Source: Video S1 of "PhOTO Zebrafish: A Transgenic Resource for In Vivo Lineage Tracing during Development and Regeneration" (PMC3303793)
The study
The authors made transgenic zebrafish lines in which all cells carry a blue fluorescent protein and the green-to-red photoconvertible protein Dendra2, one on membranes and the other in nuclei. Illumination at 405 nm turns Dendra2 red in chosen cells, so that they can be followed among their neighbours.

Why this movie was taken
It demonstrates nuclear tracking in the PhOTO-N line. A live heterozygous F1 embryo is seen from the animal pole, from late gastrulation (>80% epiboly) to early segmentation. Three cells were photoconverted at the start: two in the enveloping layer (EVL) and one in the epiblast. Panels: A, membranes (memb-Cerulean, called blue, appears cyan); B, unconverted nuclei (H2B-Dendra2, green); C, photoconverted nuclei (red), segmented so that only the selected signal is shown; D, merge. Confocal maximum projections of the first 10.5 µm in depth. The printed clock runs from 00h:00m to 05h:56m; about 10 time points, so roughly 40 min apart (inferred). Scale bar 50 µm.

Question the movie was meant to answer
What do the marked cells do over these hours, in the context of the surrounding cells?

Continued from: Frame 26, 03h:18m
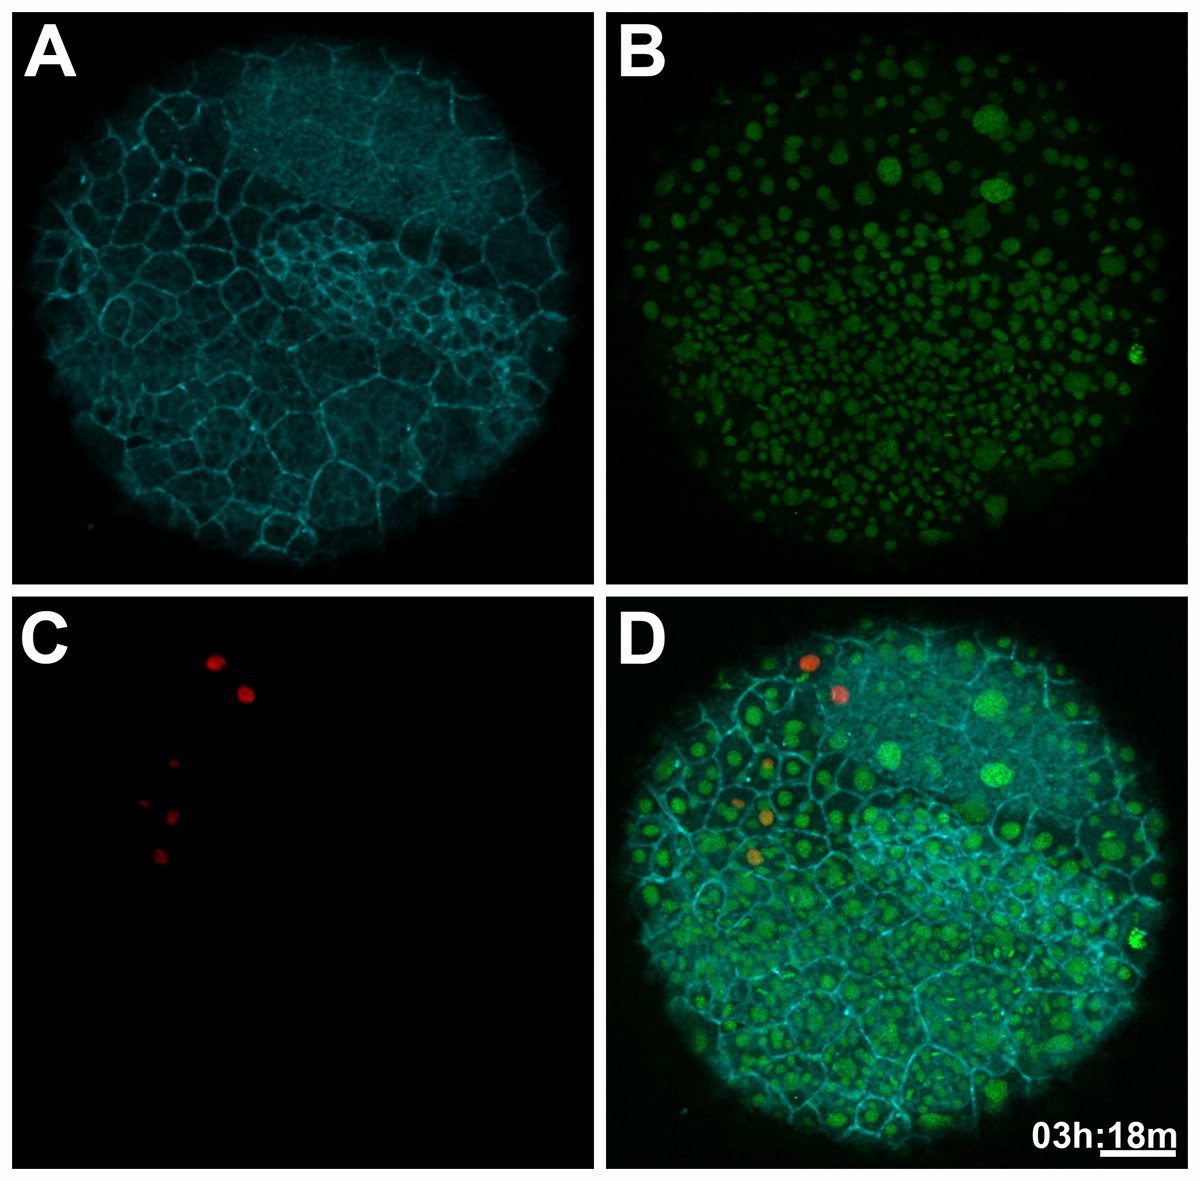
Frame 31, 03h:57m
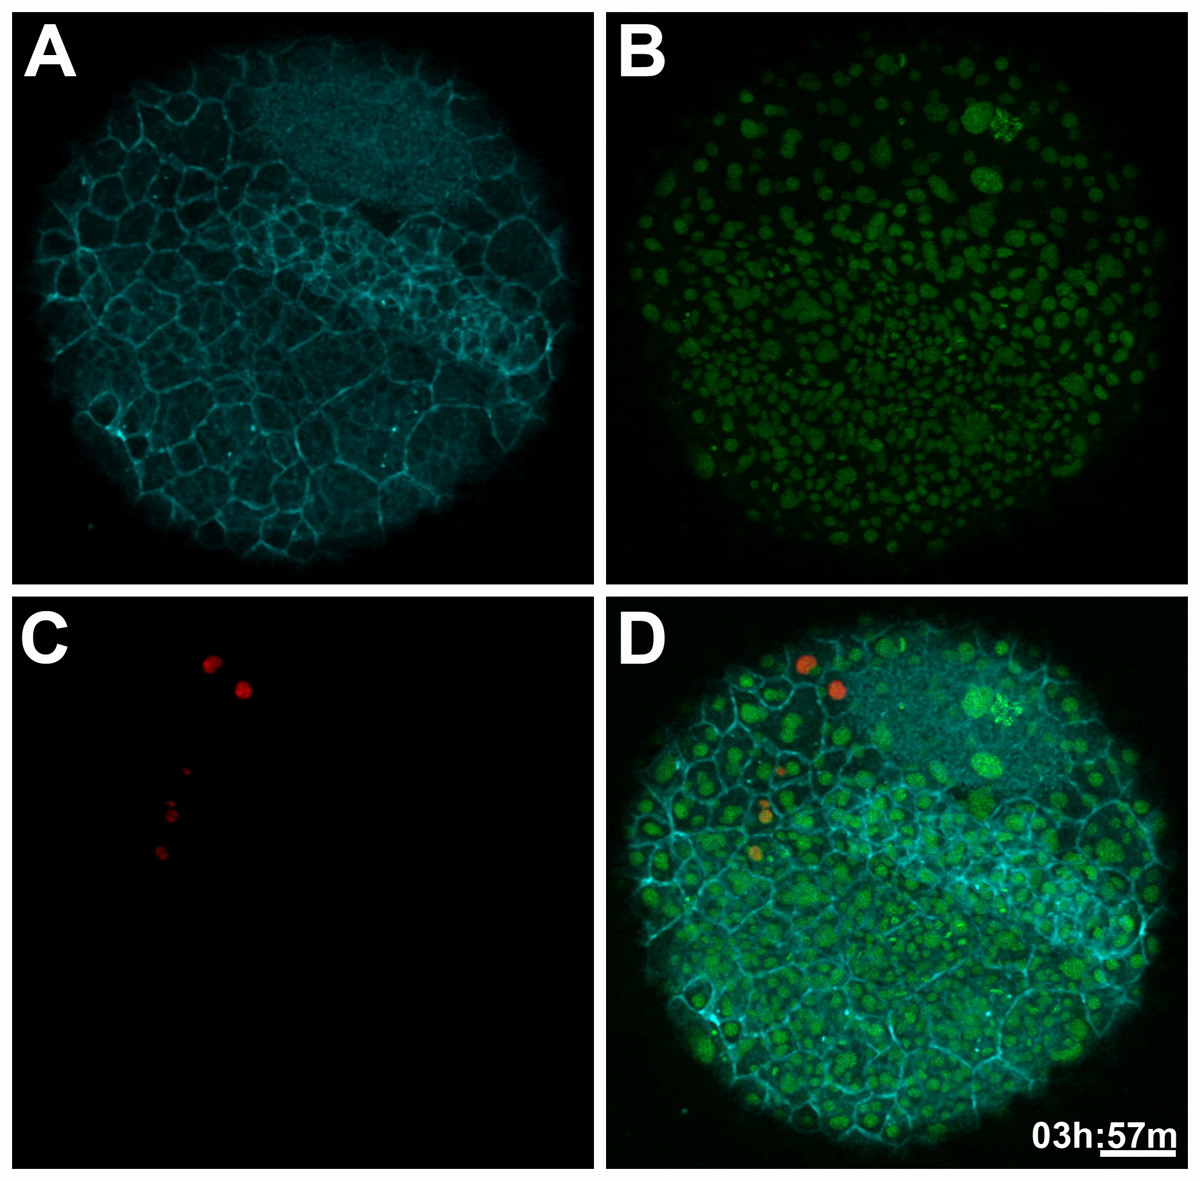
The marked epiblast sisters are moving together again beneath a nearly stationary EVL. One has travelled about 10 µm and the other about 18 µm, both toward the cap's interior, bringing them from 33 to about 24 µm apart. The faster one now nearly touches a lower EVL nucleus in projection, a chance overlap of layers rather than adhesion. This repeated closing and widening suggests each cell exchanges neighbours within a shared drift. The EVL nuclei moved only about 3 µm, and all six marks remain undivided.

A branched figure of condensed chromosomes, about 20 µm across, has appeared beside a giant nucleus in the granular patch. It has no tidy metaphase plate, so it is probably prometaphase or a multipolar mitosis in a polyploid cell, like the branched figures seen earlier in large EVL cells. Yolk syncytial nuclei normally stop dividing before gastrulation, so this one is more likely in a giant EVL cell. The two giant nuclei still in interphase have drifted about 10 µm, further than the marked EVL nuclei, so their layer stays uncertain. Thin chromatin bars show that small deep cells continue dividing too.

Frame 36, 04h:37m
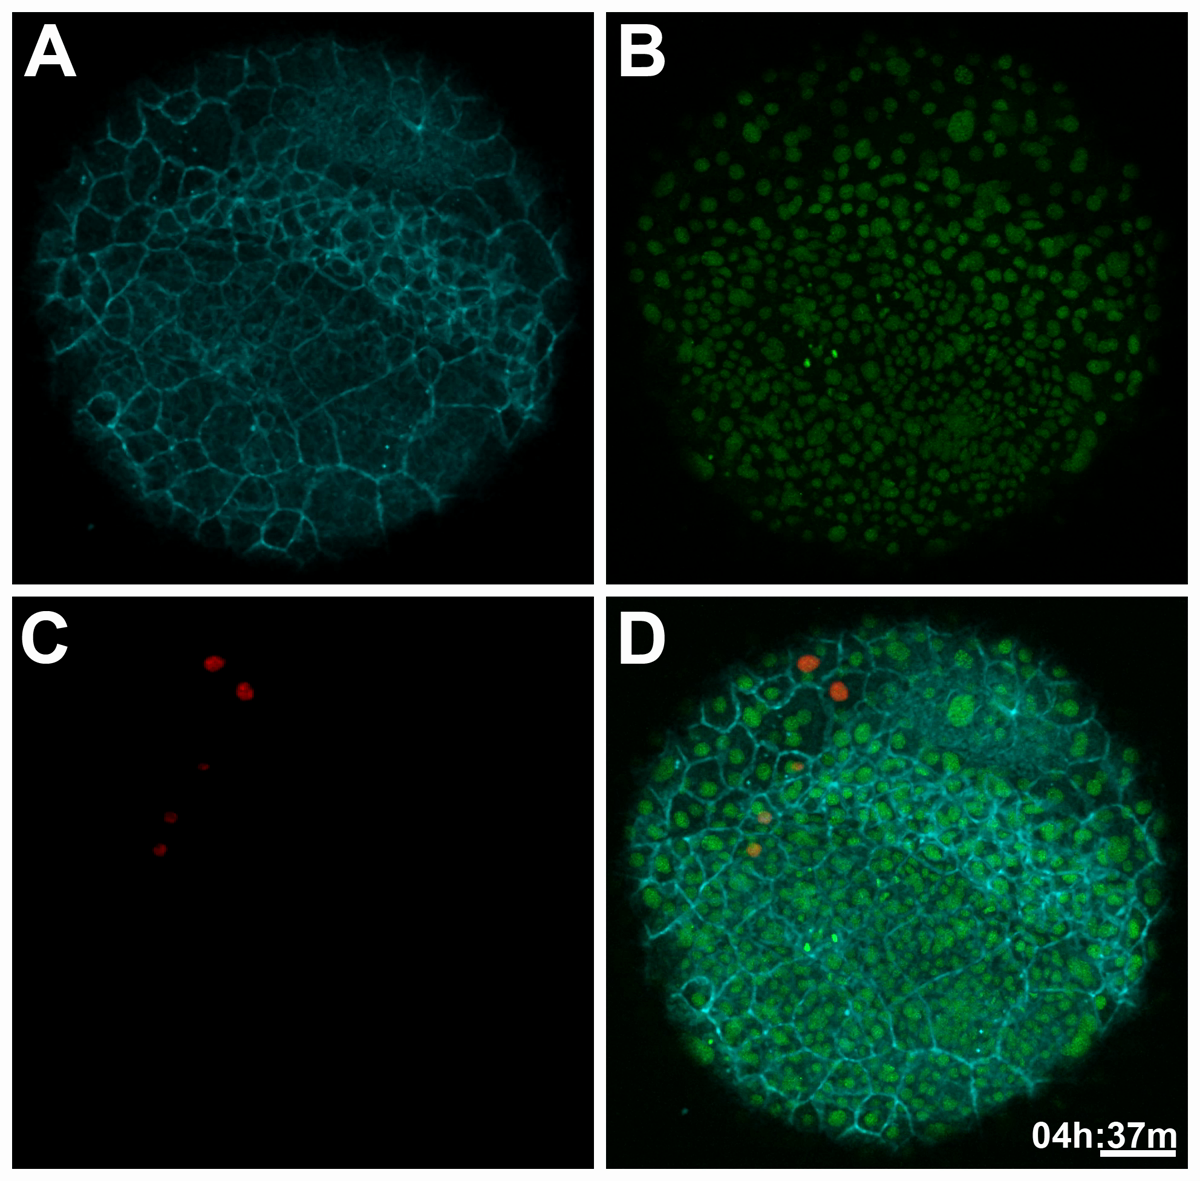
The marked EVL cells remain locked in their sheet, but one epiblast sister has dropped out of view, leaving five converted nuclei. Each EVL nucleus moved about 3 µm or less and neither pair divided. By nearest match, the visible epiblast daughter moved about 12 µm toward the cap's interior. Its missing sister, last seen overlapping the lower EVL nucleus, probably sank below the 10.5 µm imaged or dimmed below the segmentation threshold; death is possible, but no fragments mark it.

The branched mitotic figure is gone, and memb-Cerulean borders now meet at a bright point almost where it lay. Furrows converging during multipolar cytokinesis would explain this and strengthen the giant-EVL-cell reading, though a junctional rosette or cell extrusion could look similar. The small-cell mesh has spread into the granular patch, probably as deep cells move beneath it. Two very compact, bright chromatin bodies, about 20 µm apart in the crowded field, could be telophase sisters or pyknotic nuclei.

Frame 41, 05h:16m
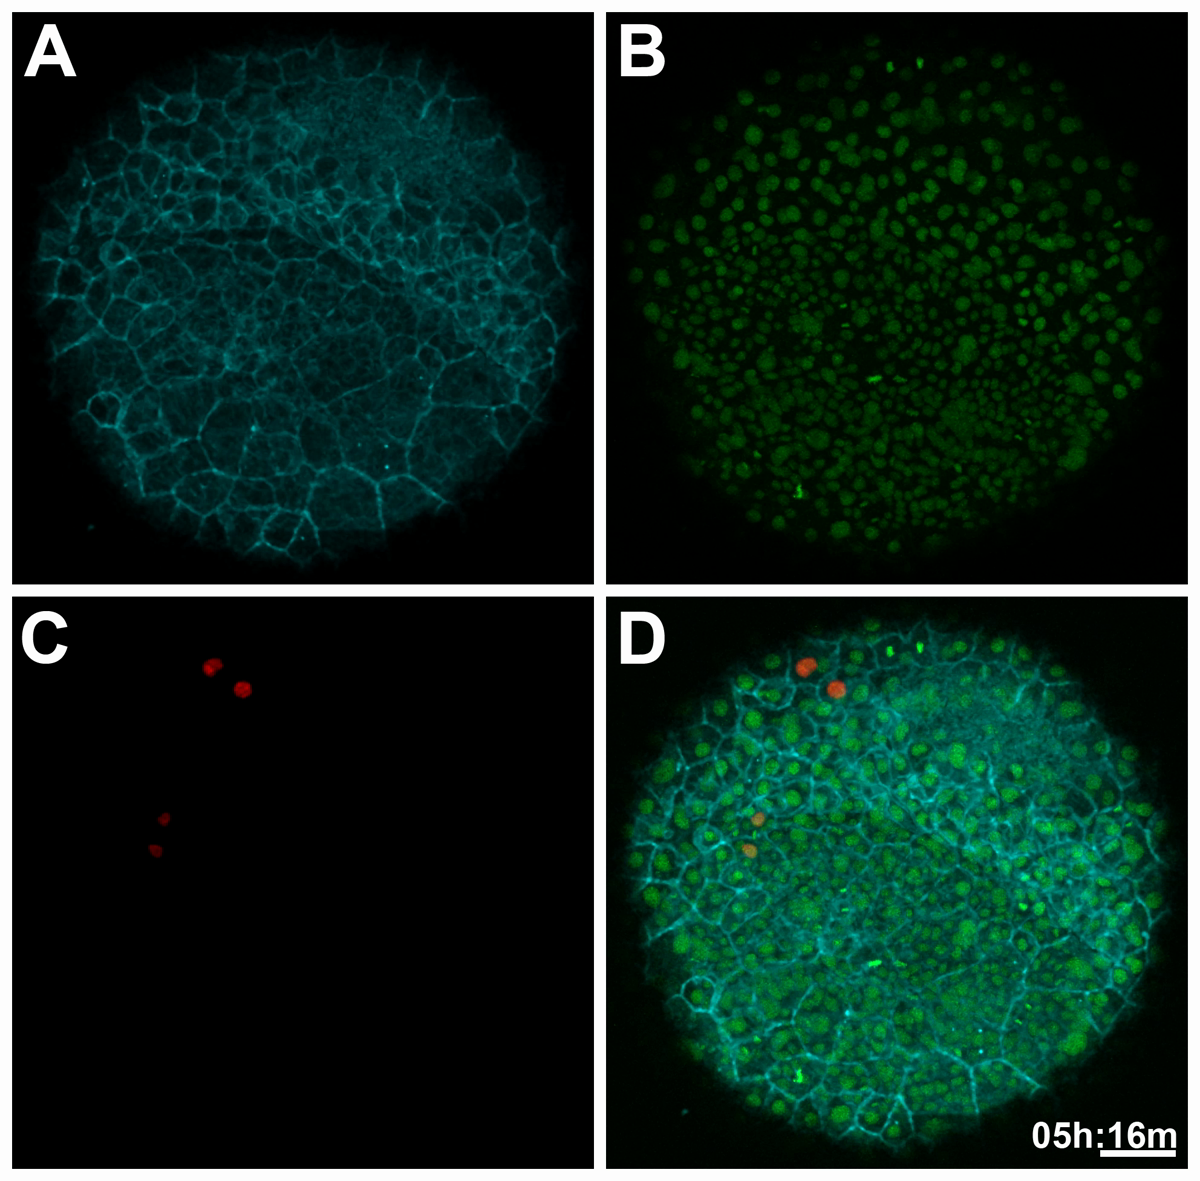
The marked EVL cells remain in their sheet, but the second epiblast daughter has now also dropped out, leaving only the four EVL nuclei. It was already the smallest and dimmest mark, after division had shared its converted histone, so it probably sank below the imaged depth or fell under the segmentation threshold; death is possible, but no fragments mark it. Its loss is not evidence of where it went. The EVL pairs stay about 26 and 22 µm apart, each nucleus shifting about 4 µm or less. One upper nucleus looks notched, but its chromatin is not condensed.

Unmarked cells are still dividing: two chromatin plates about 20 µm apart near the cap's edge are probably an EVL cell in late anaphase or telophase, and a metaphase-like bar lies in the crowded field. The two compact bodies there are gone, favouring telophase over pyknosis.

The small-cell mesh now reaches closer to the upper EVL pair, probably deep cells spreading or rising beneath the sheet. At the former membrane meeting point only a short bright border remains, about 12 µm away, with small round nuclei around it and no giant nucleus left in the patch. This fits a giant cell divided into small ones, but daughter borders are not clear enough to prove it.

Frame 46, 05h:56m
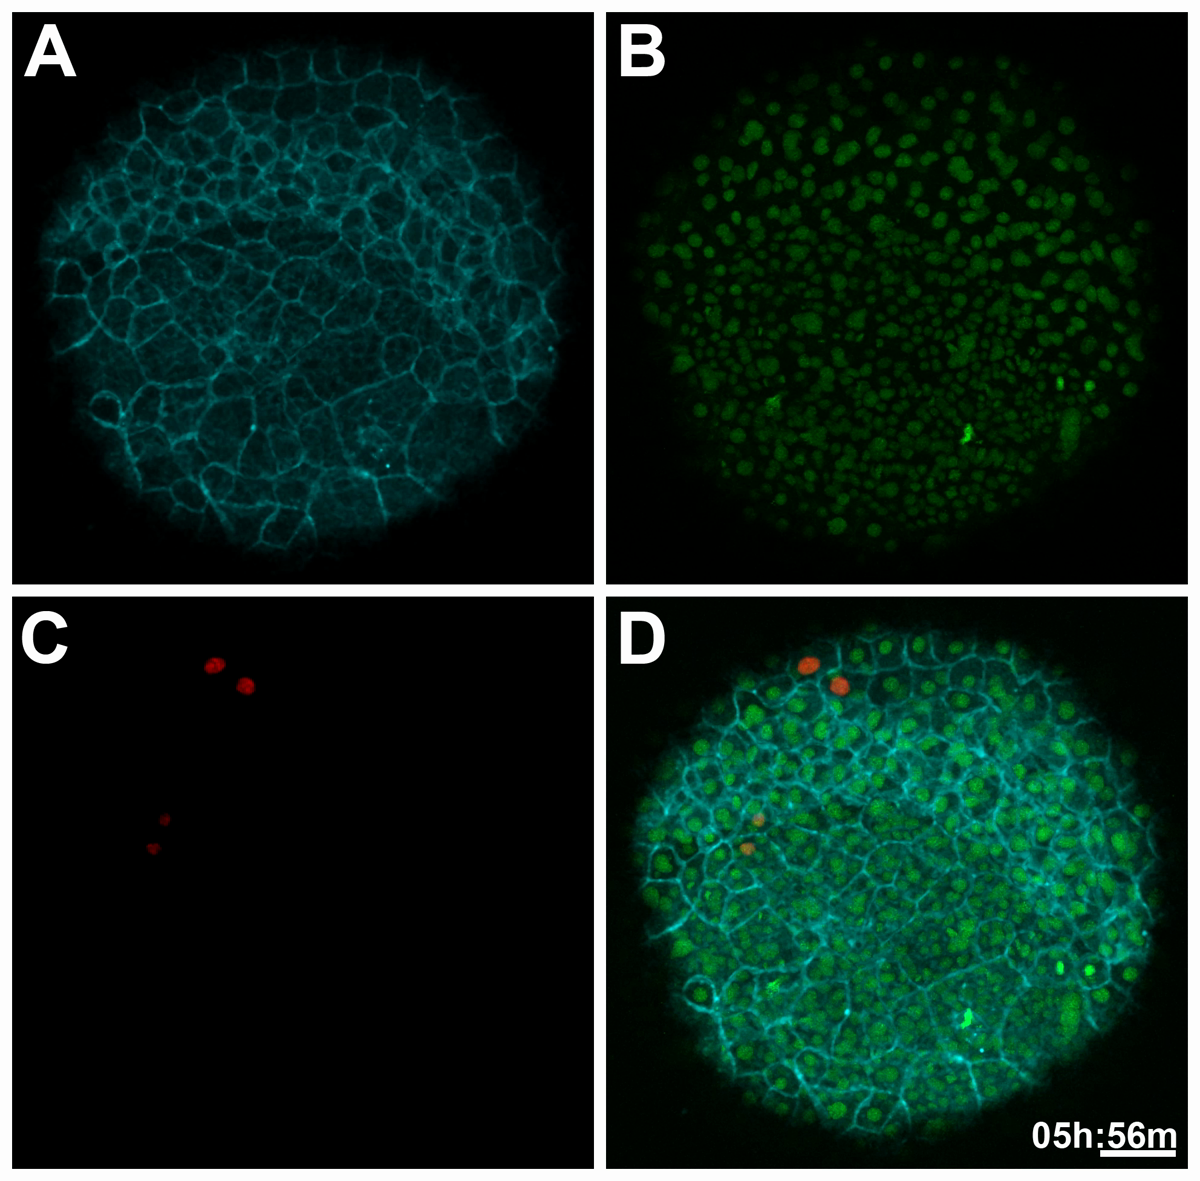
The marked EVL cells end the movie as two intact sister pairs, each nucleus shifting 3 µm or less and the sisters still about 25 and 21 µm apart. The upper nucleus has lost its notch, so that was a passing shape change. No epiblast mark has returned, leaving that lineage's fate unknown. Over six hours, EVL sisters stayed neighbours while epiblast sisters travelled beneath them, as expected if junctions bind only the surface sheet.

The EVL division near the upper pair is probably finished: its plates have given way to round nuclei in a row of bordered cells. Another pair of compact chromatin bodies, about 20 µm apart on the opposite flank, is probably in telophase. A large ragged chromatin mass beside membrane specks could be an early mitosis or a dying cell.

Cell borders now cross nearly the whole granular patch. Where the branched figure lay, they enclose cells with single nuclei about 10 µm across, as division of a giant EVL cell would leave. So many borders appearing at once, with the small-cell mesh now beneath them, suggest that moving deep tissue or focal shift exposed the rest.

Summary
The embryo carries a cohesive surface epithelium, the EVL, over motile deep cells as gastrulation gives way to segmentation. Converted H2B-Dendra2, stable and inherited through mitosis, showed how each layer treats its daughters. By 00h:40m both marked EVL cells had apparently divided; the later pair decondensed by 01h:19m, and neither pair divided again. The sisters stayed beside each other to 05h:56m, as expected of junction-bound cells.

The marked epiblast cell slid away from its EVL neighbour by 00h:40m and had most likely divided by 01h:19m, when its mark was a beaded streak. By 01h:59m its daughters were about 42 µm apart. They travelled beneath the EVL, drawing closer and separating by turns, until one left view by 04h:37m and the other by 05h:16m.

Around them, unmarked cells kept dividing, and at least one large EVL cell split into three by 00h:40m. A small-cell mesh advanced beneath the cap, its edge moving about 170 µm by 02h:38m, probably the front of the forming head; the same edge is plain in transmitted light (Video S2). The borderless granular patch shrank and its giant nuclei left view, through tissue movement, division or focus.

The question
Partly answered. The three marked cells became six: each divided once, the EVL sisters remained neighbours in a nearly static sheet, and the epiblast sisters migrated independently of it. The 00h:00m, 00h:40m and 01h:19m frames show the EVL divisions, 01h:19m and 01h:59m the epiblast division, 01h:59m to 03h:57m the sliding between layers, and 05h:56m the persistent EVL pairs. The EVL result is clear. The authors' segmentation (Video S2) gives the same six cells and counts two epiblast nuclei already at 01h:19m. The epiblast result is still weaker, because roughly 40-minute gaps require matching by nearest position and both daughters disappear, probably through depth or dimming. Three cells in one embryo cannot establish rules for each layer, and final fates are not shown.

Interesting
First, some large EVL cells appear to divide more than two ways. A three-armed chromosome figure at 00h:00m gave three bordered, mononucleate cells at 00h:40m; a second figure at 00h:40m and a third at 03h:57m were also followed by small cells. Polyploid or formerly multinucleate cells could be shedding extra genomes. In zebrafish rab25 mutants, EVL cells that fail cytokinesis become multinucleate and go through multipolar cytokinesis (PMC8034978). I am fairly confident of the first case, less of the others, and unsure whether the giant nuclei in the granular patch are all EVL rather than yolk syncytial. Deeper, faster stacks with spindle and centrosome labels, plus DNA content measurements, would decide.

Second, the EVL sister pairs ended closer than they began, by different routes. The upper pair closed steadily from about 32 to 25 µm; the lower pair spread from 23 to 32 µm by 02h:38m, then closed to 21 µm. Rounded cells re-spreading after mitosis could explain the widening, and falling tension after epiboly or the advancing tissue beneath the closing. The distances are measured, but the causes are guesses, since curvature could foreshorten them. Three-dimensional cell areas and laser cuts of junctions would test it.

Third, the epiblast sisters went from about 12 to 42 µm apart in the interval after division, then closed to under 30 µm. Deep cells may exchange neighbours rapidly after mitosis within a shared drift. I am moderately confident; tracking many sister pairs every few minutes, with and without blocked convergence, would test this.

